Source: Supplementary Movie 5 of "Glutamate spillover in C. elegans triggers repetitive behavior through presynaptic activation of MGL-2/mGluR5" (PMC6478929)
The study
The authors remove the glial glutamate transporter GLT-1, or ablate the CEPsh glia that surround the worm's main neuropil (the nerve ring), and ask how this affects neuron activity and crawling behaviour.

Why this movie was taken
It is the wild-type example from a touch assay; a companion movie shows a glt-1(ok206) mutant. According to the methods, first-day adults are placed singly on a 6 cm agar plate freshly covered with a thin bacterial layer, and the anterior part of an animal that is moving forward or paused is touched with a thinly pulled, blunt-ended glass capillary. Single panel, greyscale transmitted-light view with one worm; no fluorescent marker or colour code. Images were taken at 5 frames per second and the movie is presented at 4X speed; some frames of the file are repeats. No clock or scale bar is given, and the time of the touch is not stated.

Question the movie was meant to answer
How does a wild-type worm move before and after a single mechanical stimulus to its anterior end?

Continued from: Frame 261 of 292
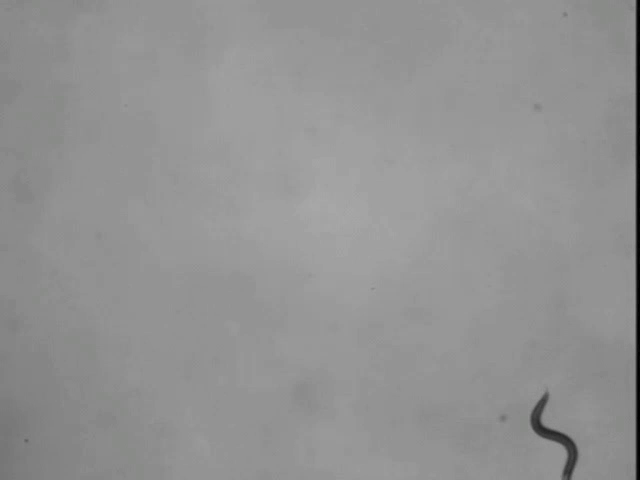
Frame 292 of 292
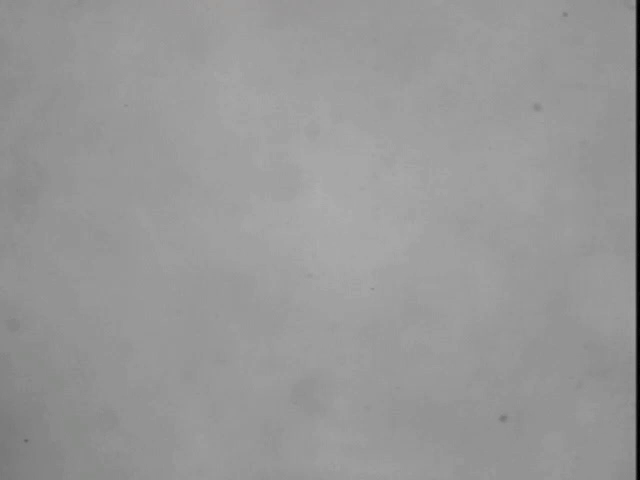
The worm carries its forward run out of the field, and no second reversal is visible after the single escape. The tail slips steadily inward without a halt or outward push, until the last visible part of the body leaves. The tail tip points first to one side and then the other as it passes through bends that stay almost fixed on the agar. Alternating waves are therefore still running off the tail, probably driven by AVB and B-type motor neurons while AVA stays quiet.

This wild-type animal thus made one sustained reversal, begun as the capillary lifted from its anterior, resumed forward crawling without an omega turn, and kept going for more than 20 s. In published work, loss of GLT-1 lets glutamate spill over onto MGL-2 receptors and promotes repeated reversals. The clean recovery here fits intact clearance, but only comparison with mutants can assign it to GLT-1, and behaviour after the worm leaves view is unknown.

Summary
Crawling depends on which command circuit wins: AVB with B-type motor neurons sends bends tailward for forward travel, and AVA with A-type neurons sends them headward for backing. Touch receptors such as ALM and AVM normally tip the balance toward backing.

Two-thirds of the file's frames are distinct images, so at 5 images per second each file frame is about 0.13 s and the whole movie about 39 s. The worm crawled forward until about frame 74 (10 s), even as the capillary came down over its head and passed back and forth across it (frames 43–66, 6–9 s). The glass was sharpest, so probably lowest, over the head and neck for about the last second (frames 67–74). As it lifted, the worm switched to backing (frames 75–76, 10 s), with waves starting at the tail. Backing continued after the glass left, covered about one and three-quarter body lengths in just under 6 s, slowed by more than 40% in its later half and ended at about frames 117–118 (16 s). The head then led again on a new heading, without an omega turn. After a pause of about 1.5 s (frames 145–156), forward crawling continued, faster than before, until the worm left the field near the end of the movie (38–39 s). Neuron activity and glutamate are inferred, not seen.

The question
The movie answers this clearly for movement and only partly for the link to touch. Before the reversal, this wild-type worm crawls forward steadily (frames 1–74). As the capillary lifts it makes one sustained reversal (frames 75–118), then returns to forward crawling and keeps going for more than 20 s, with no second reversal visible (frames 118–292). Contact itself is never visible, and no clear print of the glass remains on the agar as it does in the companion mutant movie, so the stimulus time, response delay and which receptors fired remain uncertain. The companion *glt-1* animal reverses several times after one stimulus, so the contrast fits a role for GLT-1 clearance in ending the escape. One animal of each kind cannot establish the typical response, and behaviour after this worm leaves the field is unknown.

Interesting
1. The worm took a new heading without an omega turn, although it made about five alternating tail bends while backing, and touch-evoked reversals of four or more body bends most often end in one (PMC3614513). Deep tail bends during backing, then a head swing of ordinary depth, together turned its course by roughly 80–90°. I am fairly sure of the behaviour, less of the cause. Tracking many touched animals could relate tail-bend depth, reversal length and exit heading, with RIV or SMD ablated to test turning control.

2. The later forward run, about 0.22 body lengths per second, was roughly 1.3–1.5 times the pre-touch pace. This could be touch-induced arousal through FLP-20 (PMC6162336) or FLP-18 (PMC8932558), or ordinary roaming. The worm had already sped up, from about 0.12 to 0.18 body lengths per second, before the reversal, so confidence in a touch effect is low. Longer tracking of touched and sham-approached worms, including *flp-20* and *mec-4* mutants, would test it.

3. While backing, the nose stayed almost exactly on the trunk's track, and it left that track within a fraction of a second of the return to forward travel. Tyramine from RIM acting through LGC-55 could relax head muscle, but the trailing head may simply follow the trunk. Confidence is good for the pattern, low for the mechanism. High-magnification imaging of *tdc-1* and *lgc-55* mutants would separate these.

